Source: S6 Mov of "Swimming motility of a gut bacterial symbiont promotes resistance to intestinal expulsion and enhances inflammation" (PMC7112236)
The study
The authors colonise germ-free larval zebrafish with a gut Vibrio strain or its mutants and use light sheet microscopy of live, anaesthetised larvae to ask what bacterial swimming and chemotaxis do in the intestine.

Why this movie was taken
The bacteria (ΔmotGOF) lack the flagellar motor genes pomAB but carry a switch that expresses pomAB when the inducer aTc is added. They colonised the gut with the switch off; aTc was added to the medium at time zero. All bacteria carry dTomato; GFP reports the switch being on. The movie is greyscale and which channel is shown is not stated (probably dTomato). Yolk, swim bladder and ventral skin can autofluoresce. Part 1: time lapse, clock in hours, whole intestine stitched from several fields, foregut at left; each frame is a maximum projection of a 3D stack; scale bar 200 µm. Part 2: real-time movie of a different fish about 6 h after induction, foregut, clock in seconds; scale bar 50 µm.

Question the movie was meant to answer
After the motor genes are switched on in an established population, do the bacteria's behaviour and location in the gut change, and if so how and when?

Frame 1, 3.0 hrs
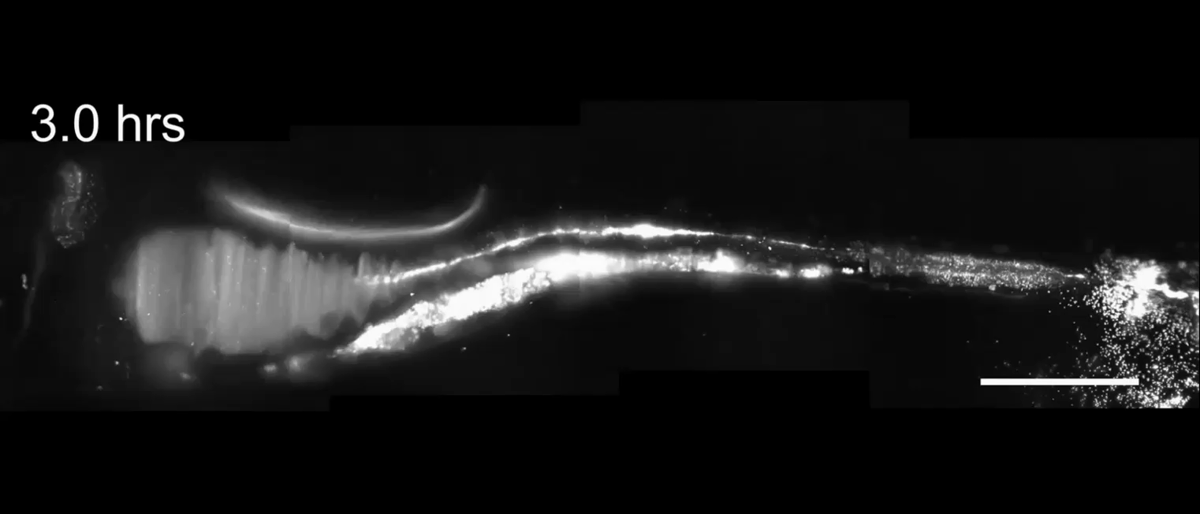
The larval intestine is a muscular tube, with a wide foregut bulb below the swim bladder narrowing through the midgut to the hindgut and vent. Gut contractions mix its contents and push them out, so resident bacteria persist by dividing and resisting this transport. Vibrio normally swims with a flagellum turned by ions flowing through PomA/PomB stator units. Its parent strain lives almost wholly as single motile cells, whereas the pomAB mutant forms aggregates (PMC8514234). These bacteria settled without PomAB; aTc now tests whether restoring the stators lets them leave their positions and swim forward.

At 3 h the resident bacteria are still packed behind the bulb. They form a thin dense strand along the midgut lumen, a thin thread marks the vent, and many separate cells lie outside the fish, probably expelled. The thick band beneath the strand is probably yolk or skin autofluorescence, and part of the grainy hindgut signal could be tissue.

The bulb holds only about a dozen resolvable specks in a diffuse, striped haze. That haze is probably fluorescent lumen background rather than bacteria, since the study's non-motile Δmot fish show the same striped glow where few cells are seen. One projection cannot show swimming, so whether the motors already work remains open.

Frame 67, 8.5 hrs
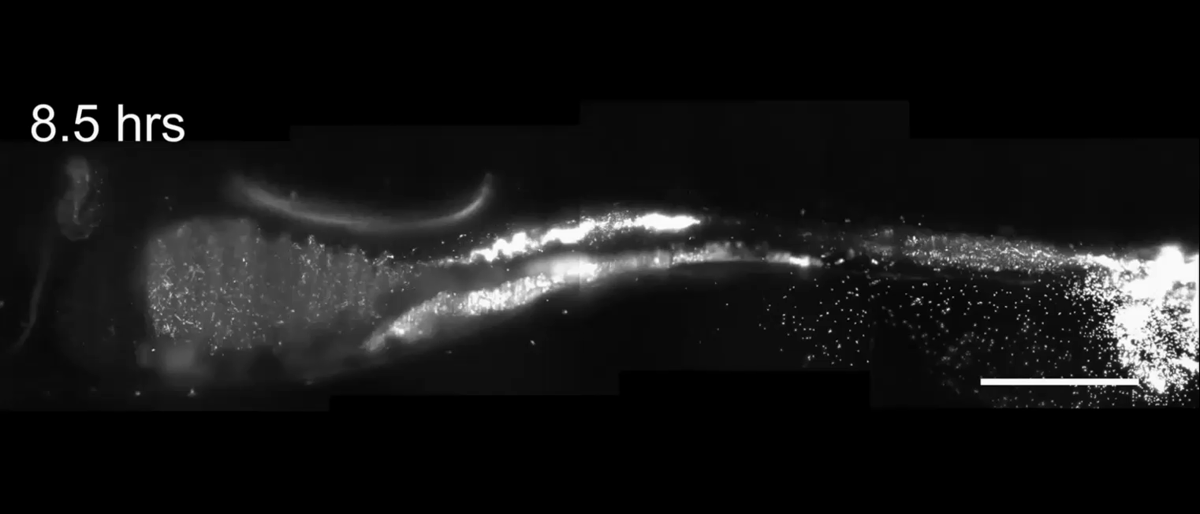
The bacteria are now colonising the foregut. From about 5 h, separate cells surround the front of the packed midgut strand, at the neck behind the bulb. The front of the bulb shows only faint specks until about 5.5 h; its countable cells then double by 6.5 h and triple by 8 h, and the narrower rear of the bulb fills from about 7.5 to 8 h. Restored PomA/PomB probably lets cells leave the strand and swim forward against gut transport. Division of a few residents, or swallowing of cells from the medium, could contribute.

In the midgut, the strand stretches into the hindgut at 5.5 h, but by 6 h it has shortened again, is patchy at 6.5 h, and then thickens. Gut contractions probably expelled or pulled back its rear part, while growth or loosening of the aggregate thickened the rest.

The mass at the vent grows, and outside cells spread beneath the body. This need not involve swimming, because cells also build up outside the study's non-motile Δmot fish. The ventral band stays in place, as autofluorescent tissue would.

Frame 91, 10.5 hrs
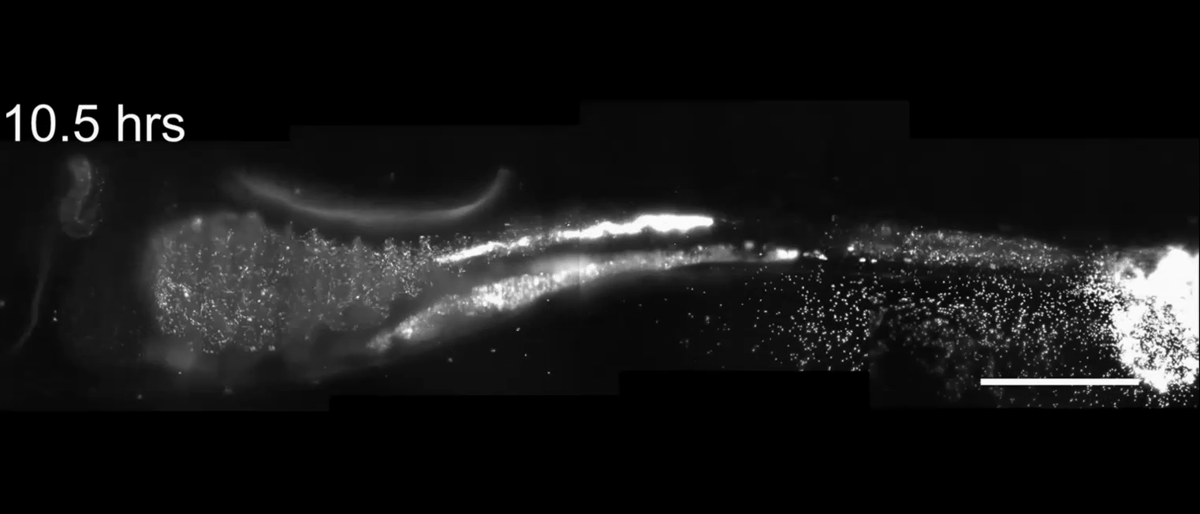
The foregut population is slowly becoming established, while gut transport keeps acting on the packed bacteria in the midgut. Separate cells in the front of the bulb increase modestly by 10.5 h, and the narrowing rear stays occupied, linking the bulb to the midgut. Cells swimming forward with restored PomA/PomB, then dividing there, would explain this, but half-hourly projections cannot separate arrival from growth.

The midgut mass closes its gaps by 9 h. At 9.5 h its front has shifted backward, leaving scattered single cells, and a thin tail stretches into the hindgut. By 10 h the tail is gone and the mass ends near its earlier position, with its front reaching forward again by 10.5 h. Gut contractions probably drew it out; the tail was then either expelled or pulled back. The compact mass persists, so any loosening is incomplete: packed and dispersed cells coexist.

Outside, cells roughly double beneath the body, through continued shedding, growth in the medium or swimming.

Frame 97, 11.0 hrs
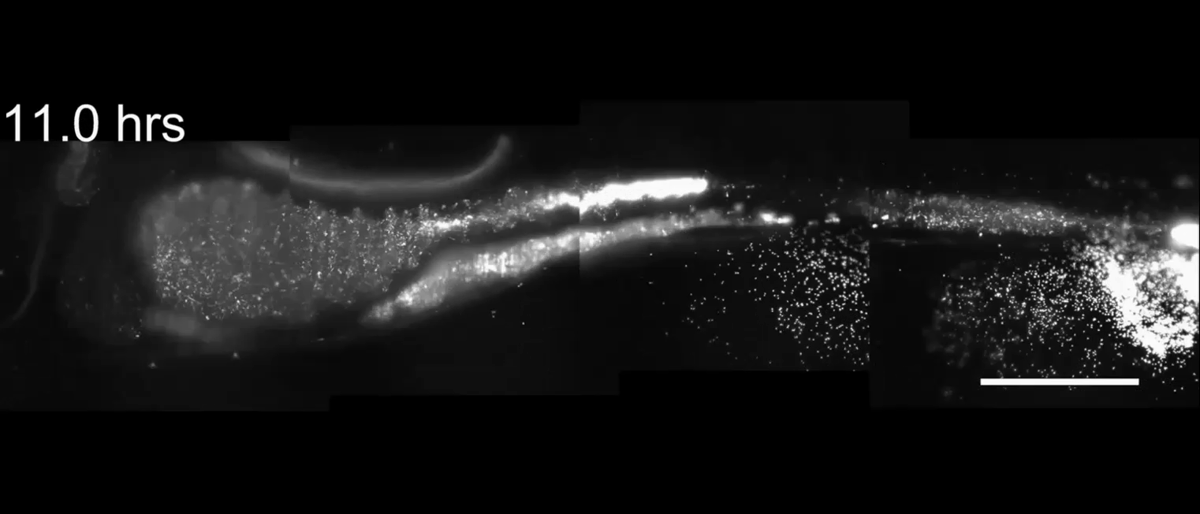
The front of the packed midgut population looks looser while its rear stays intact. At 10.5 h a thin, continuous streak of bacteria reached toward the bulb. At 11 h most of that stretch shows separate cells and small clumps spread across the lumen, with one short dense remnant further forward. The mass behind remains compact and ends at about the same place along the gut. Cells swimming out of the aggregate with restored PomA/PomB could explain this and would create a source of cells for the bulb. A contraction could equally have sheared the streak or pulled part of it backward. The fish also moved during this scan, so one time point cannot show that the change is lasting.

The bulb population is retained, with no clear gain.

Near the vent, the outside mass looks sparser and patchier, with a compact bright piece at the body. The same movement, which leaves mismatched field edges, probably disturbed or hid part of these shed cells, so this is not good evidence of a new expulsion.

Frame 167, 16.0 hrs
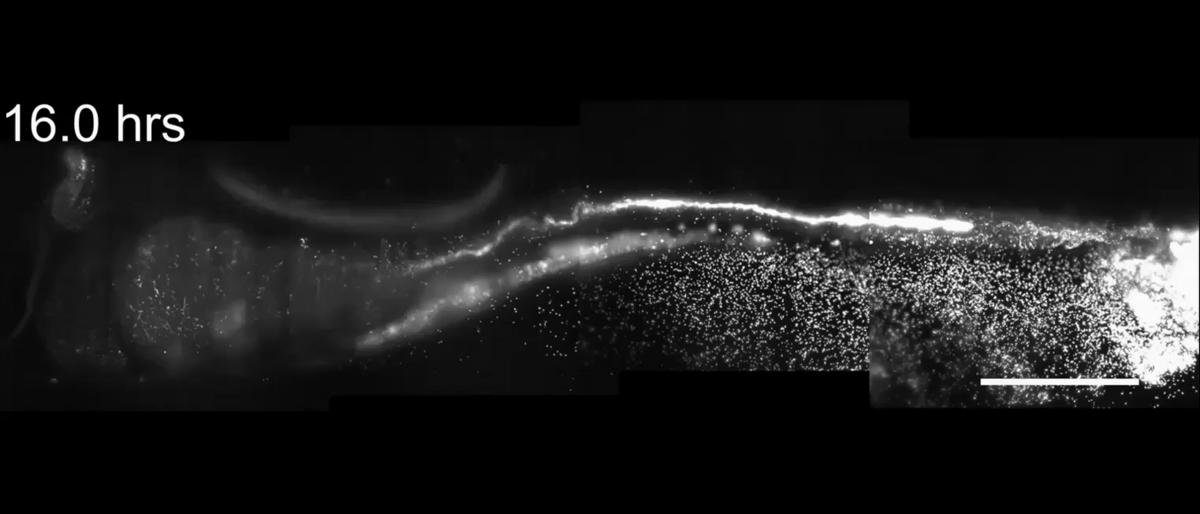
The gut is now clearing bacteria from the midgut, and later the foregut gain fades too. At 11.5 h the streak toward the bulb is continuous again, so the loosening seen at 11 h did not last. The packed mass edges backward by 12 h, then by 12.5 h its rear end jumps roughly 0.35 mm into the hindgut. By 13 h only a thin thread remains, joined to a larger mass at the vent: probably a contraction drove the mass back and much of it was expelled. Sudden loss of large aggregates is known in this system (PMC8514234).

The remaining bacteria form a thicker, buckled strand by 14 h, and by 16 h a strand runs from behind the bulb into the hindgut. Mucus probably binds these cells into a cord that gut movements draw out and fold.

The bulb keeps its separate cells for longer. The front still holds about as many at 13.5 h as at 11 to 12 h and most of them at 15.5 h, but the rear empties by then, and by 16 h the front is sparse as well. They may have been swept into the strand or flushed out. Bleaching could contribute, since the lumen haze also fades, but outside cells keep increasing. Motor induction evidently does not guarantee a lasting foregut population in this fish.

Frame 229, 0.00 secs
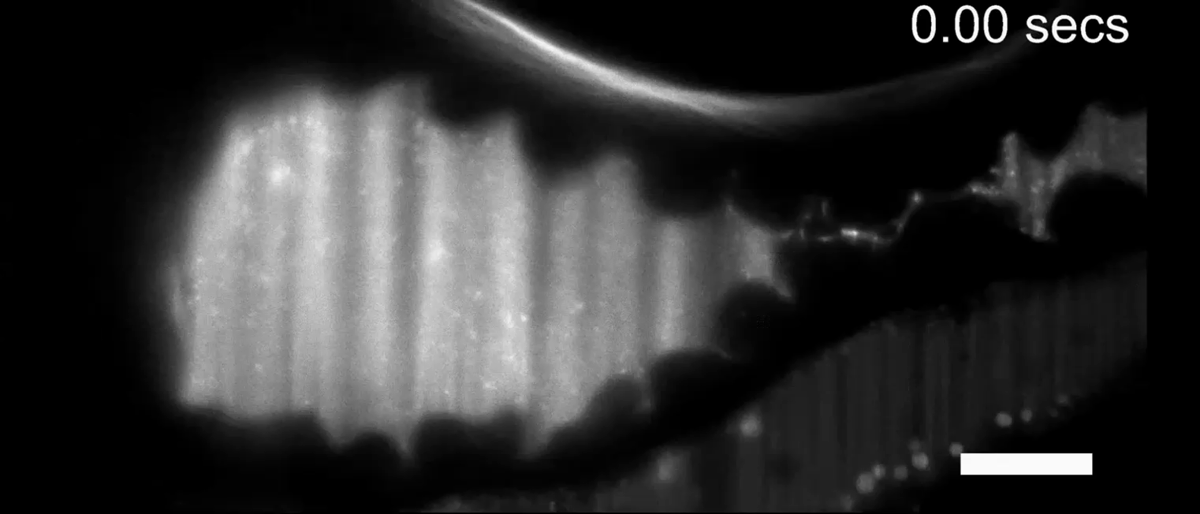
In this second fish, about 6 h after induction, the foregut bulb holds many separate bacteria in a bright lumen. Specks, probably individual cells or small clumps, are scattered through a smooth haze that outlines the dark, folded epithelium. The haze is probably fluorescent luminal fluid with some out-of-focus cells rather than a dense population, because the study's non-motile Δmot fish shows a similar striped glow. Behind the bulb, the lumen closes to a thin, crooked channel lined with bright bacteria, then widens into another filled pocket. That narrowing is probably a contraction or closely pressed folds, a passage that bacteria must get through to move between bulb and midgut.

Dispersed cells in the bulb would fit restored PomA/PomB, but there is no view of this fish before induction, and one instant cannot show swimming. This is also a separate fish, so it cannot be read as a later stage of the first.

The stripes cross lumen and yolk alike, so they are light-sheet shadows rather than structures in the gut.

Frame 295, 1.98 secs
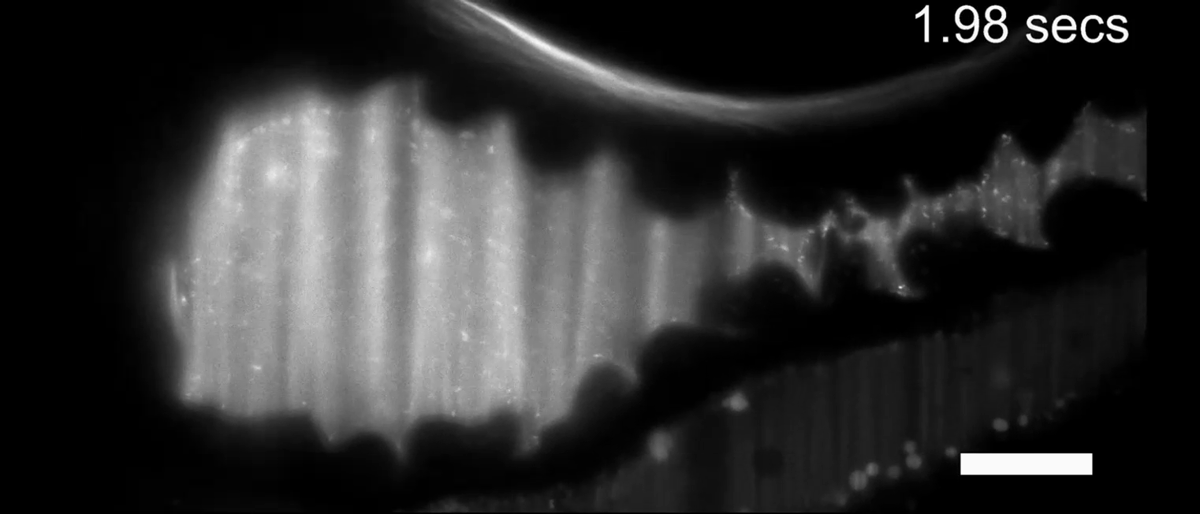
The gut reopens the passage between bulb and midgut within about two seconds, so the narrowing was mostly a transient closure. The folds begin to part in the first half second, and by 2 s the crooked channel has become a chain of connected pockets. Cells in the front of the neck move almost all tailward, at several micrometres per second, so the opening channel probably draws luminal fluid and bacteria in from the bulb. Just ahead, the ventral wall of the rear bulb is already rising by about 10 µm, as if the constriction were moving headward.

In the bulb, many specks follow short, fairly straight paths at about 15 µm/s, and after the first half second neighbouring cells go in different directions. Shared flow would carry them together, so these cells are very probably swimming with restored PomA/PomB. In the study's non-motile Δmot fish, bulb specks hold still until the gut moves, then all shift the same way. The bulb's front wall and a larger bright clump barely move here, so some bacteria probably remain stuck.

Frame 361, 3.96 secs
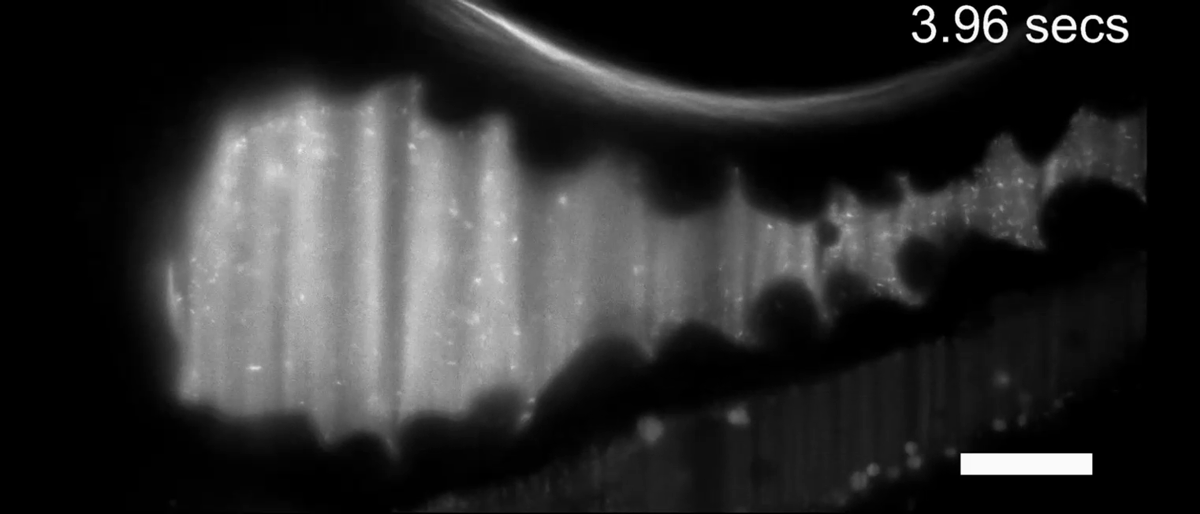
The gut keeps reopening the neck behind the bulb, and by 4 s the chain of pockets has become a broad, continuous passage. The constriction meanwhile moves headward instead of simply relaxing: the rise of the ventral wall peaks just in front of the neck at about 3 s, while farther forward in the rear bulb the wall is still climbing and has risen by about 25 µm. Retrograde propulsion is described at this bulb-to-midgut transition in larval zebrafish (PMC6357389).

The two movements exchange contents between the regions. A bright clump travels tailward from the rear bulb into the neck at nearly 20 µm/s, and most tracked neck cells also go tailward, probably with fluid displaced from the rear bulb and drawn into the opening. Bacteria that lined the squeezed channel are now spread across its lumen as separate cells or small clumps.

In the bulb, single cells keep running along short paths at about 15 µm/s, headward and tailward about equally, which fits swimming with restored PomA/PomB rather than flow. A few bright specks hold their place, so stuck cells or clumps coexist with mobile ones.

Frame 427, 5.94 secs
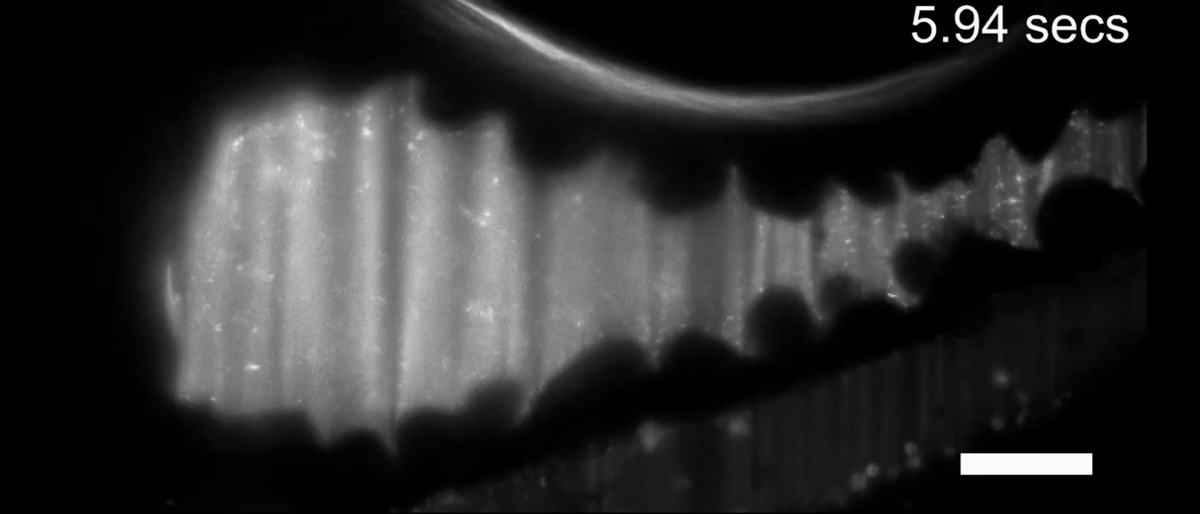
The contraction wave fades as it runs headward through the bulb, and flow in the neck turns around. The ventral wall of the rear bulb is highest at about 4.7 s, then a smaller rise of about 11 µm reaches farther forward by about 5.8 s. This is a retrograde wave of roughly 25 µm/s that dies out before the front wall. The neck stays open, but its bacteria, which show no net movement between 4 and 5 s, go mostly headward after 5 s at an average of about 12 µm/s. Their shared direction suggests luminal fluid being pushed toward the bulb, although swimming could add to it.

In the bulb, cells still run in mixed directions at 15 to 20 µm/s and cross each other's paths. Swimming powered by restored PomA/PomB explains this better than flow, which is separable here because it is coherent only in the neck.

Other bacteria stay put: a bright elongated speck low in the front of the bulb, and two loose clusters toward its rear that persist from about 4.6 to 4.9 s. These are probably clumps or cells held in mucus.

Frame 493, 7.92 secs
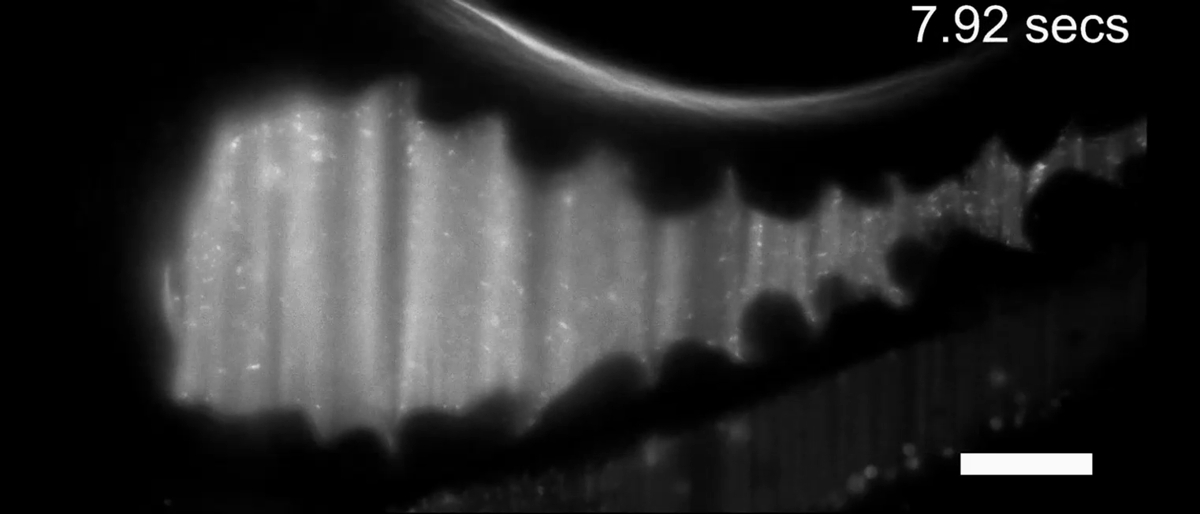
The gut squeezes the midgut end of this field again and drives the neck's contents headward. The rearmost pocket narrows slowly from the start of this interval and faster after about 7 s, to less than half its height, as its dorsal edge drops toward the ventral fold. Over the same time more than four-fifths of tracked cells in the neck move headward, at an average of about 16 µm/s, so the contraction is probably pumping fluid and bacteria toward the bulb while the passage is still open.

A larger, fuzzy clump appears in the rear bulb by 6.6 s and drifts headward at about 8 µm/s, dimming after about 7.3 s. It probably rides the displaced fluid, which therefore reaches the rear bulb. The raised ventral wall there sinks back at the same time.

Single cells elsewhere in the bulb still run in mixed directions at 10 to 20 µm/s. This spread of headings beside a slowly drifting clump favours swimming with restored PomA/PomB over shared flow.

The low front speck stays put. Of the two rear clusters, one thins out and the other seems to remain as a compact clump, so some bacteria stay held together.

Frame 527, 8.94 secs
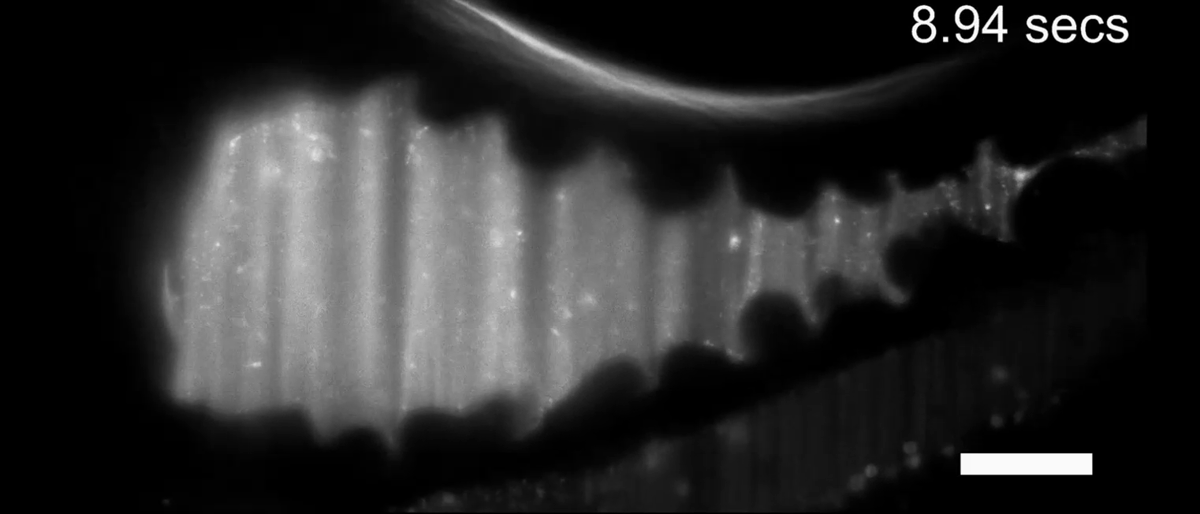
The gut now closes the midgut end of this field, cutting the passage to a thread a few micrometres wide within about a second. The ventral fold rises against the dorsal wall, and the narrowing then spreads to the pocket just ahead, which begins to shrink. The contraction therefore seems to be travelling headward. Bacteria at the mouth of the closure gather into a compact bright wedge from about 8.4 s, probably squeezed together and perhaps held by mucus, so the gut can pack cells as well as disperse them.

Nearly all tracked cells in the neck move headward, and a bright clump at the front of the neck travels almost 20 µm the same way in under a second. That shared direction means displaced fluid is probably carrying bacteria, swimming or not, from the midgut side toward the bulb.

In the bulb, where no such common drift is seen among single cells, most small specks keep moving in mixed directions while the low front speck stays put. Swimming with restored PomA/PomB remains the best explanation there, but in the neck it cannot be separated from flow.

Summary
The larval gut mixes and expels its contents, so resident bacteria must divide, hold on or swim against transport. PomA/PomB are the stators that drive Vibrio's flagellum. In the first fish, 3 h after aTc, bacteria lay packed in a midgut strand, with cells at and outside the vent, and the bulb showed few resolvable cells. Separate cells appeared around the strand's front and then in the bulb from about 5 to 6.5 h. They reached a plateau from about 7.5 to 8 h, with the highest count at 10.5 h. The packed mass persisted beside them until a jump into the hindgut by 12.5 h left only a thread by 13 h. Bulb cells outlasted it but were sparse by 16 h, when a strand ran along the gut.

In the second fish, about 6 h after induction, single cells in the bulb ran in mixed directions at about 15 µm/s. A constriction passed headward from the neck through the rear bulb over about 6 s. Flow in the neck went tailward while it opened, then headward from about 5 s as the midgut end closed.

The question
The movie answers this largely. Behaviour: in the real-time frames, bulb cells follow separate, crossing paths while the front wall is still, as swimming predicts. The same tracking in the study's non-motile Δmot fish finds no such movement, only shared shifts when the gut moves. Location: separate cells enter or multiply in the foregut from about 5.5 to 6.5 h and hold there for hours, as the 3 and 10.5 h frames show. The change is gradual and incomplete, since a packed midgut mass coexists with dispersed cells, and it does not last to 16 h in this fish. Swimming is not seen in the time lapse itself, and neither fish is shown moving before induction, so restored motors are the likely cause of the relocation, not a demonstrated one.

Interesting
1. The gut may expel bacteria in bursts even after induction: most of the midgut mass moved backward between 12 and 12.5 h. The displacement is clear, but expulsion by a contraction is inferred. Faster imaging, with contractions blocked or in fish with reduced gut motility, would test this.

2. Some bacteria stay put among mobile ones, such as the low front speck in the second fish's bulb, which persists from about 4 to 8.9 s. They could be held in mucus, stuck together or weakly induced. I am fairly sure of the persistence, not its cause. Tracking cells in 3D with the GFP reporter and a mucus stain would separate these.

3. Retrograde contractions may help bacteria reach the foregut: neck cells and a clump move headward at about 10 to 20 µm/s as the midgut end closes, as fast as cells swim. The drift is clear, but that it gives lasting forward transport is a guess, since the neck also drew cells tailward seconds earlier. Tracking inert beads beside swimming and non-motile cells through many contraction cycles would show which are kept forward.

